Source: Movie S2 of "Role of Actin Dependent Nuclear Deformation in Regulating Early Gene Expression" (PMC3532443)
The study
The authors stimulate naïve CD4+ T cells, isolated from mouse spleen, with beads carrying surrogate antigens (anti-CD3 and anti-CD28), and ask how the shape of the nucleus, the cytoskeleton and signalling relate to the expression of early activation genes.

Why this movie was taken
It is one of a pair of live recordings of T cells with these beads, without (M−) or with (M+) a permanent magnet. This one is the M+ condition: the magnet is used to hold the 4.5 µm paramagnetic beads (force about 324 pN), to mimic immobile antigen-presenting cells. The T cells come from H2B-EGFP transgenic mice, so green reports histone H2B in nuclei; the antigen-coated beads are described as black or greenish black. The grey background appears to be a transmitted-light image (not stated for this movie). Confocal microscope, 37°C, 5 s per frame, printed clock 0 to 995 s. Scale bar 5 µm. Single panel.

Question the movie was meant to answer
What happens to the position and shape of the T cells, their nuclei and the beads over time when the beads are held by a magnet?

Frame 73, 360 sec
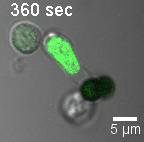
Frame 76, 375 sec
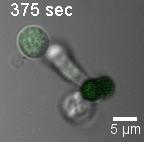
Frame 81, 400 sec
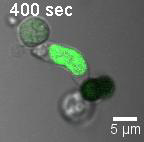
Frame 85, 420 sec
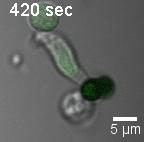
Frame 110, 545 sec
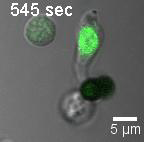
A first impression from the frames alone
The cell lengthens with only one end visibly held, and its neck can be slack, so the stretch may be generated inside the cell rather than by hauling against the bead. Seen: the cell grows from about 9 to 15 µm while its rear swings freely, tilts out of focus and reverses. Only the bead end is visibly fixed. At 595–630 s the neck is an arc rather than a straight line, so it is not always a taut tether. Inference: a cell gripping only at the bead cannot stretch itself end to end. Either the rear grips something unseen, flow pulls it, or the cell elongates actively through protrusion at the neck plus lateral cortical squeezing. Rough Stokes estimate, not measured: a free particle moves up to about 0.8 µm/s (8 µm in 10 s). In watery medium that puts drag on a body of 3 µm radius well below 1 pN. Flow could swing a floppy cell but hardly stretch its cortex. The immobile bead may then matter as an adhesive reference point rather than a load, which would fit elongation also occurring in the no-magnet movie.

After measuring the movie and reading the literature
Bead-held T cell lengthens without staying taut
In one movie a T cell attached to a magnet-held bead grows from about 9 to 15 µm long while its other end swings and its neck is often bent, and in a second movie a T cell behind a freely moving bead grows nearly as long, so a fixed bead to pull against is not needed, although a grip on the glass is not ruled out.

A T cell stuck to a magnet-held bead changes from a ball to a long, necked cell. The first reader asked how, since only one end is visibly held. What cannot be tested comes first: the movies have no depth information, membrane marker or force readout, so contact with the glass and tension in the neck are unmeasured. There are two cells in two movies.

The observation holds in the one magnet cell. Contour length rises from 9.3 to 15.4 µm and the bead-nucleus gap from 1.8 to 5.1 µm. Area grows too, so tilt is not the main cause. The rear swings and leaves focus; during the two main lengthening windows it was nearly still in 1 of 21 steps. At full length the cell is often bent: about 15% excess arc at 395-410 s and near 610 s, with rough hand traces at 625-630 s giving 18 µm arcs over 12 and 9 µm chords. The bend at 595 s is mild. However, bending is not special to lengthening: only 8 of 26 lengthening frames were clearly bent. A slack neck at full length does not prove that it was slack while growing.

Flow is a poor stretching agent. Drag is about 0.05 pN, against a published naive T-cell cortical tension near 142 pN/µm. Length does not follow a bystander cell's motion, though swinging does weakly.

The no-magnet movie both helps and limits the claim. Its cell lengthens from 8.2 to 13.5 µm before its bead docks on others, and the bead moves ahead of the cell in 30 of 35 steps, so a fixed bead to haul on is not required. But from frame 78 to 87 its rear stays nearly still while the front advances, which suggests a grip on the glass. "Generated wholly inside the cell" is therefore not shown.

The source paper points to actin: nuclei elongate without a magnet and under blebbistatin, but not with latrunculin A, which speaks against myosin squeezing. It also holds contrary evidence: under cytochalasin D nuclei elongate only on immobilised beads, and CD69 and phosphorylated p130Cas are higher when beads are held. Load may still matter for signalling.

Husson and colleagues showed that anti-CD3 beads trigger an actin-driven protrusion that reaches about 8 µm at nearly zero load. What is left as new is the free-rear, bent-neck description of one cell.

Verdict: observation confirmed; interpretation partly supported. Hauling on a fixed bead and flow are unlikely main causes; a substrate grip remains a serious rival.

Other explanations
1) Grip on the glass by rear or underside (about 40%). For: in M- the rear stays within about 1 µm over frames 78-87 while the bead end advances about 3.6 µm and length rises from 8.8 to 11.7 µm; the cell then follows the bead, as a crawling cell would. Against: in M+ the rear moves in nearly all lengthening steps and leaves focus, so any grip is brief or on the cell body.
2) Hauling against the fixed bead as main cause (about 15%). For: cytochalasin D rescue only in M+, larger bead-nucleus peaks in Fig 1d, force-dependent CD69, higher p-p130Cas; lengthening frames are mostly near straight. Against: lengthening with a bead moving ahead, bent neck at full length, no bead movement towards the cell. Pulls too weak to move the bead are invisible.
3) Flow (under 3%). Drag on a 3 µm sphere is 0.04-0.06 pN against a naive T-cell cortical tension of about 142 pN/µm. Length does not follow the proxy; swing does weakly. The bystander may crawl or stick, so the null is weak; the force scale carries the argument.
4) Tilt or defocus as whole cause (about 5%): contributes at frames 69-79 only.
5) In M-, the bead is drawn to the other beads and drags the cell (about 5%): beads do chain, and forward motion alone cannot tell pushing from dragging, but no magnet is applied and the approach began many µm away.

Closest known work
Nearest: PMC3091878 (opened by search terms), Husson 2011. Same: anti-CD3 bead triggers an actin-driven protrusion that grows at nearly zero load, then pulls. Differs: micropipette force probe; protrusion length, not whole-cell elongation with a loose rear. New here: only the free-rear, bent-neck description, in 1 cell.
PMC3532443 (source, opened): nuclear elongation in M-, latrunculin-sensitive, blebbistatin-insensitive.
PMC10225623 (opened): naive T-cell cortical tension and volume; force scale only.
PMC3212573 (opened): tail-attached or suspended Dictyostelium keep extending pseudopods.
PMC2276041 (abstract only): migration-associated T-cell polarity.

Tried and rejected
Test of whether lengthening happens in bent postures: negative (8 of 26 frames, p=0.15). Test for a still rear: absent in M+ main lengthening, present in M- frames 78-87. Bead displacement against length (rho -0.48) set aside: both trend with time and the bead shift points away from the cell. Failed runs redone: checks. Automatic segmentation not used after frame 125 (second cell overlaps). Faulty single Movie S1 segmentations (e.g. frames 31, 163) ignored.

